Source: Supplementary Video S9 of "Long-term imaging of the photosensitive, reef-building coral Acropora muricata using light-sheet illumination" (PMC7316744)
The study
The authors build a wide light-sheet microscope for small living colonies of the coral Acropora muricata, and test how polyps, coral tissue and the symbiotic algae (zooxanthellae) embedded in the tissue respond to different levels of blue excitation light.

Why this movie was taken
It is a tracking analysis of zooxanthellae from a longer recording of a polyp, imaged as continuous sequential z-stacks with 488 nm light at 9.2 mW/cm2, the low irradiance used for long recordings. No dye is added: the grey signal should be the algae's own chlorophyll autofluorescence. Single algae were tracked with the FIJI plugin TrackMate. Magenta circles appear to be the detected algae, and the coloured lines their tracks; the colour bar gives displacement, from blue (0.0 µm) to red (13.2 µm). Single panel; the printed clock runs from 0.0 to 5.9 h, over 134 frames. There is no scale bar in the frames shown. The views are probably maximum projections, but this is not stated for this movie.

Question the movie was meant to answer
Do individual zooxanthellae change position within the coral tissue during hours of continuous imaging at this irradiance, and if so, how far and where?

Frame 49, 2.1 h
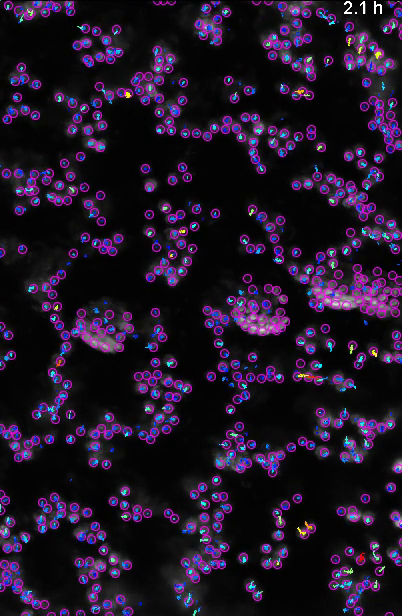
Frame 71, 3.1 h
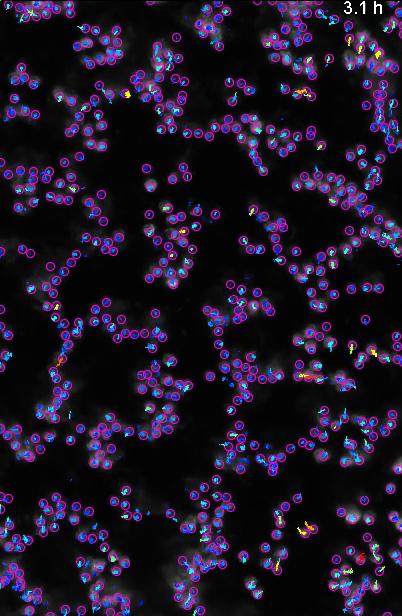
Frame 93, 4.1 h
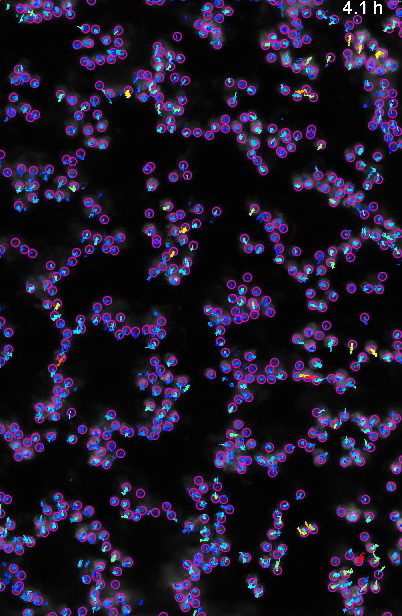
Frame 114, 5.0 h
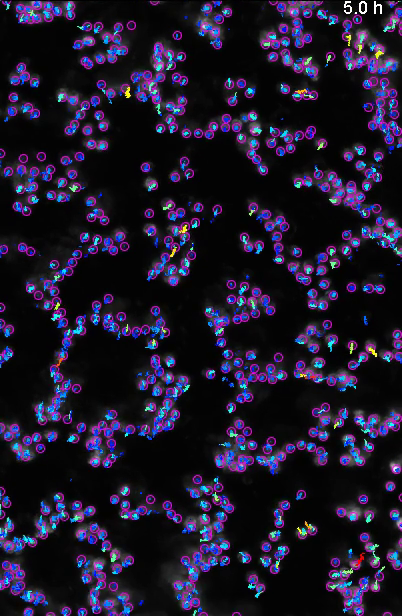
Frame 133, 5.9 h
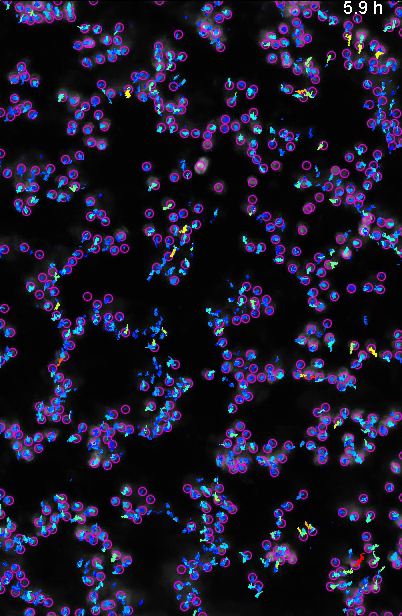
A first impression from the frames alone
Loose single algae and small clumps become abundant only in the last hour. The notes' counts of small untracked bright objects stay low up to 5.0 h, then rise to about 70 in the last 0.9 h, with one hovering clump counted many times. By 5.9 h several bright singles are scattered over a gap in the upper right. Expulsion after accumulated light, a normal daily rhythm of release, or algae carried in from elsewhere could all produce this. A delayed onset under the supposedly gentle irradiance would matter for the method, but no alga is seen leaving its host cell.

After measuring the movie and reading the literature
Loose coral algae increase late, after earlier release
In one six-hour recording of a living coral, loose algae near the polyp increase in the last half hour, but the wider movie shows bright loose algae hanging between the tentacles hours earlier, so release did not start late, and where the late ones come from was not tested.

What could not be tested comes first. This is one recording. There is no dark control, no coral-free chamber and no adequate repeat among the three other experiments opened. Single algae could not be followed between stacks. The source and cause of the loose algae are therefore unknown.

Corals normally shed some of their symbiotic algae. The first reader saw loose algae become abundant only in the last hour of a tracking movie and wondered about a delayed release under gentle light. Overlays hide the cells in that movie, so I found its field in the parent recording, Video S7. It is a crop turned by 180 degrees, and its upper right is the edge nearest the tentacles.

The late rise is real. Transient objects in the crop number 12 to 34 per hour for five hours, then 133, of which 93 lie in five final frames where that method is permissive. A detector of isolated bright discs, free of that bias, rises from 0.82 per frame in the fifth hour to 5.14 in the sixth. The rise is strongest beside the polyp, 0.19 to 4.86 per frame, and absent in the rest of the crop, 0.71 to 0.43. These are detections, not distinct algae.

'Only in the last hour' is wrong for the coral as a whole. In the gap between the tentacles, just outside the crop, discs are visible from 1.3-1.4 h. At the strictest setting at least one is found in 61 of 62 frames between 2.0 and 4.8 h, against a background of 6 of 27 frames earlier. The gap count then falls from 5.39 to 1.58 per frame.

I first took the late rise to be these algae moving into view. The sums speak against that as the main cause. The gap loses about 3.5 discs per frame while the other zones gain about 13.8, and the total goes from about 8 to 18. Lower tissue and tissue across the polyp rise too, so my earlier control failed. The best reading is an earlier presence followed by a late net increase around the polyp, by further release or by import in the perfused water.

The paper's text, Figs 4 and 7, and supplement do not mention free algae; its conclusion concerns algae in tissue and is not overturned. Expulsion without heat stress is already reported for this species, and symbiont loss has been filmed under strong light. What is left is the position and timing around one polyp.

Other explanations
1. Relocation alone, no net increase (about 10 percent): the timing of the gap's loss fits, the sums do not, unless algae were hidden beneath tentacles or out of the imaged volume.
2. Import by the perfusion pump, from other polyps or chamber walls (about 20 percent): crop top, far from the polyp, rises 0.10 to 2.29 and tissue on the polyp's other side also rises; perfusion is stated. No coral-free control.
3. Accumulated-light expulsion: cannot be tested without a dark or low-light control; polyp stays open and tissue algae keep their arrangement. The paper's tissue fluorescence for this condition shows a dip soon after 5 h (Fig. 7C, mean of 3); this is coral tissue, not algae, and I draw no link.
4. Daily rhythm: recording in the light phase, clock hour not given; untested.
5. Counting artefact (about 10 percent as the whole explanation): end bias in the first detector, repeat counts, passing many-celled clumps at frames 127-128. The unbiased detector still rises and discs are visible.

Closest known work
PMC4262390 (opened, passages; nearest): Acropora muricata and A. selago expel Symbiodinium at non-stress 27 C, as normal or digested cells, and it cites a daily peak of expulsion at noon. Same: species, temperature, release without heat stress. Differs: cells collected from aquarium water, position and timing around a polyp not imaged. PMC4785229 (opened, passages): live imaging of symbiont loss in Pocillopora micropropagates under 2,500 umol photons per m2 per s for 8 h; differs by deliberate bleaching light, against 375 here. PMC12596636 (abstract only): expulsion and transmission of viable symbionts. Left as new: only the within-recording position and timing of free discs around one polyp.

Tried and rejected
My first reading, that the late rise was mainly movement into the crop, was withdrawn after the zone sums. My claim that lower-right tissue showed no late rise came from past-only differencing (64 against 53-72 per hour); the stricter detector shows a rise there, 0.91 to 2.32, so that control failed. Tissue on the polyp's other side also rises. Past-only differencing gave 36-66 'new' objects per hour before the rise and 62 after, and could not confirm it. The loose disc counter was swamped by settled algae. Matching without rotation failed. Injected discs were recovered at 63-87 percent, with no late gain, in the past-only detector; the disc detector was not tested in that way.

